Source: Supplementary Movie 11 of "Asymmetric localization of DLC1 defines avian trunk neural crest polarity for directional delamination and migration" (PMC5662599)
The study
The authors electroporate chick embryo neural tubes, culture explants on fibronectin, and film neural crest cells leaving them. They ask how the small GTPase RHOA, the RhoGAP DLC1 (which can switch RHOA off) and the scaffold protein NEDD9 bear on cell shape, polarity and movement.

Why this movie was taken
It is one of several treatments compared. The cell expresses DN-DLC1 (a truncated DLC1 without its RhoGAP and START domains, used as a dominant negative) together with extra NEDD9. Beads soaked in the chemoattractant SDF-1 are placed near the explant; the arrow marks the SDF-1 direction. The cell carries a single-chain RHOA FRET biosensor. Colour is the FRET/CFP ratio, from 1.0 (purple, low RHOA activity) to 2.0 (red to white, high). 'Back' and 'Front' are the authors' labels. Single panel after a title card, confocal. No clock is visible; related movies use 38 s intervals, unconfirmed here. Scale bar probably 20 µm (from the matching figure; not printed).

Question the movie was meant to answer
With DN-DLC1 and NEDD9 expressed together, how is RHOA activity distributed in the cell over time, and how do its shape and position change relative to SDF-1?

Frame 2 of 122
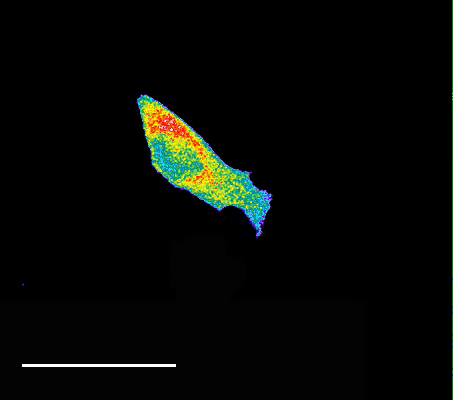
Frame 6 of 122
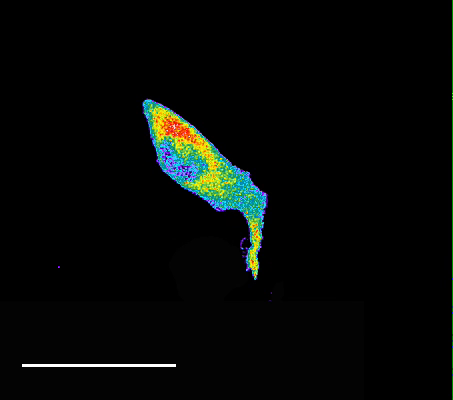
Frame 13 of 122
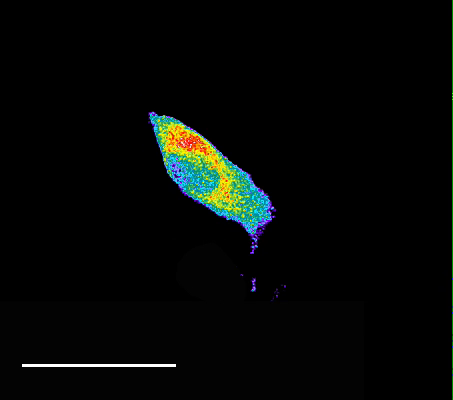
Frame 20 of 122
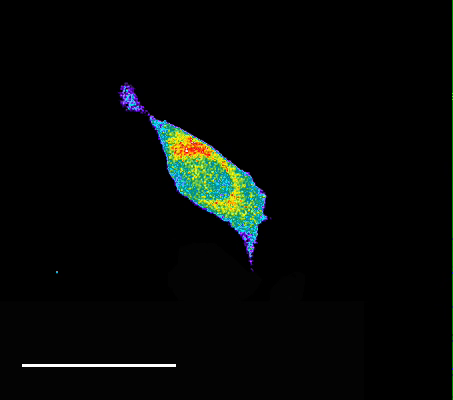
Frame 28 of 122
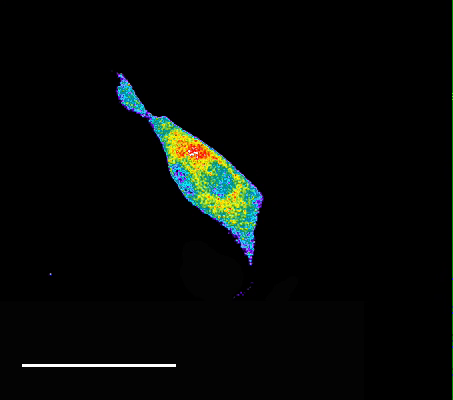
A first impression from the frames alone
The 'back' RHOA zone may keep station with the nucleus rather than with the cell's rear. Seen in frames: at the start the peak ratio lies about 5-6 µm from the rear tip (assuming a 20 µm bar). By the end the rear process reaches about 13 µm behind the peak, which is compact and abuts the probable nucleus. By eye, the peak stays roughly 3-4 µm from the centre of the low-ratio oval or round area throughout, although that area itself changes shape. The rear process grows without the zone following it. Inference: the zone may be organised around the nucleus, for example at perinuclear actomyosin, the centrosome/Golgi region or a thick membrane-rich region, rather than at a rear cortex. 'Back' RHOA would then position or push the nucleus more directly than it retracts the tail, which could explain why a strong zone coexists with a tail that does not release. A thickness-related or internal-membrane sensor signal could give the same pattern.

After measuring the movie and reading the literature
RHOA zone keeps no fixed distance to nucleus
In this one migrating neural crest cell the strongest RHOA signal stays in the cell body beside the probable nucleus while a thin new process grows out backwards, but its distance to the nucleus shrinks by more than a third, and in none of the three cells where that distance could be measured did it stay fixed.

The decisive tests could not be run: there is no nuclear or organelle marker, no raw channels and no non-responsive sensor. The nucleus is inferred from a low ratio, and the main movie is a single cell.

The question was whether the strong RHOA zone in a DN-DLC1 plus NEDD9 neural crest cell is attached to the nucleus rather than to the rear.

The first half of the observation holds in this cell. The zone starts 5.7 µm from the rear tip and ends 13.6 µm from it (20 µm bar assumed). The rear advances until about frame 14, then a thin new process grows backwards. It is not an old tail that fails to let go.

The second half does not hold. The distance to the centre of the low-ratio area falls from 4.4 to 2.7 µm, although the zone keeps touching that area. The body rear is not fixed either: 4.7 to 6.8 µm, with variation of 9-18% depending on how the process is removed, against 19% for the nucleus.

Across movies a constant zone-nucleus distance was found in 0 of 3 measurable cells: -38% here, -20% in Movie 12 (NEDD9) and +68% in Movie 3, where the zone moves from 16 to 27 µm from a well-tracked nucleus towards the new rear end (50 µm bar). Two results go against my own preference for the cell body as reference. By variation alone the nucleus is steadier than the body rear in 2 of 3 cells: Movie 12 (13% vs 18-31%, equal at the largest radius) and Movie 3 (19% vs 32-35%). And distance to the body centroid varies by 26% and 44% in those cells. In control Movie 7 the body-rear distance is steady (about 24 µm, 7%) while the trailing fibre lengthens, but the nucleus could not be tracked.

What is seen, then, is a one-sided patch inside the cell body near the nucleus, rigidly tied to neither landmark. What makes it is untested. A thickness or internal-membrane contribution remains open: ratio rises with distance from the outline (r about 0.4, but 0.23 in Movie 12), with the pinhole at maximum and no bleed-through correction. Pushing of the nucleus is untested.

The source paper contains most of this: schematics with the zone directly behind the nucleus, a back/front split at the nucleus, this cell in Figure 6c, perinuclear activation in the Discussion and a reviewer's remark. Only the distance tracking is added, and it is negative. I score it low.

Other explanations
1) Zone organised around the nucleus, about 25% (raised). For: it abuts the low-ratio area in the main cell; steadier reference in 2 of 3 cells by CV. Against: distance changes in 3 of 3; in Movie 3 it grows from 16 to 27 µm and rises within each half of the movie (16.1 to 23.5 in frames 2-53; 21.9 to 27.1 in 54-103), so the frame 54 jump does not cause it, and overlays show the tracker on the nucleus.
2) Thickness, internal-membrane or background-subtraction effect on the ratio, about 20%. For: ratio correlates with distance from the outline (median r 0.43 main, 0.41 Movie 7, 0.43 Movie 3, but only 0.23 Movie 12); pinhole at maximum, no bleed-through correction. Against: the zone is one-sided and relocates in Movie 3. Untested without raw channels.
3) Rear cortex zone, about 5%. Against: peak lies well inside the outline (main 12-16 px; Movie 2 4-12.5 µm) and does not enter the new rear process. For: in Movie 3 it ends near the rear end.
4) Zone pushes the nucleus: untested. They approach each other in the main cell, which neither shows nor excludes it.

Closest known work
Nearest: PMC5662599 (source; opened, read in part). Same cell and zone, described as rear cytoplasm, drawn behind the nucleus, perinuclear activation discussed. Left as new: only the distance tracking, which shows no fixed relation to the nucleus.
PMC2603592 (opened at passages): RhoA FRET in migrating cells shows an inner and an outer ring of high activity; no tracking against the nucleus in passages read.
PMC4857094 (opened at passages): in endothelial cells nocodazole first activates RhoB perinuclearly but RhoA/C peripherally.
PMC7380942 (opened at passages): persistent high RhoA at the rear; no nucleus-tied zone in passages read.
PMC7399486, PMC7080992 (openings only): GEF-H1/RhoA coupling and nuclear translocation in neurons; background only.

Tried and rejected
Nucleus as one low-ratio oval throughout: uncertain, two patches from about frame 20. Mean-shift nucleus tracker: jumps between patches in the main movie and sits at the cell edge in Movie 7 before about frame 40 (even from frame 40 CV 29%), so those values were discarded; overlays show it holding in Movies 3 and 12. Ray-to-edge distance: unstable. Movie 7 body-rear value from a check used an axis from the failed nucleus and the wrong bar; replaced by a fixed axis. A first combined rerun returned nothing. Movie 2: the zone could be located in 16 sampled frames but the elongated, changing low-ratio area was not tracked. nls-EGFP bleed into the nucleus: unlikely by inference, since it should raise the nuclear ratio (vectors).

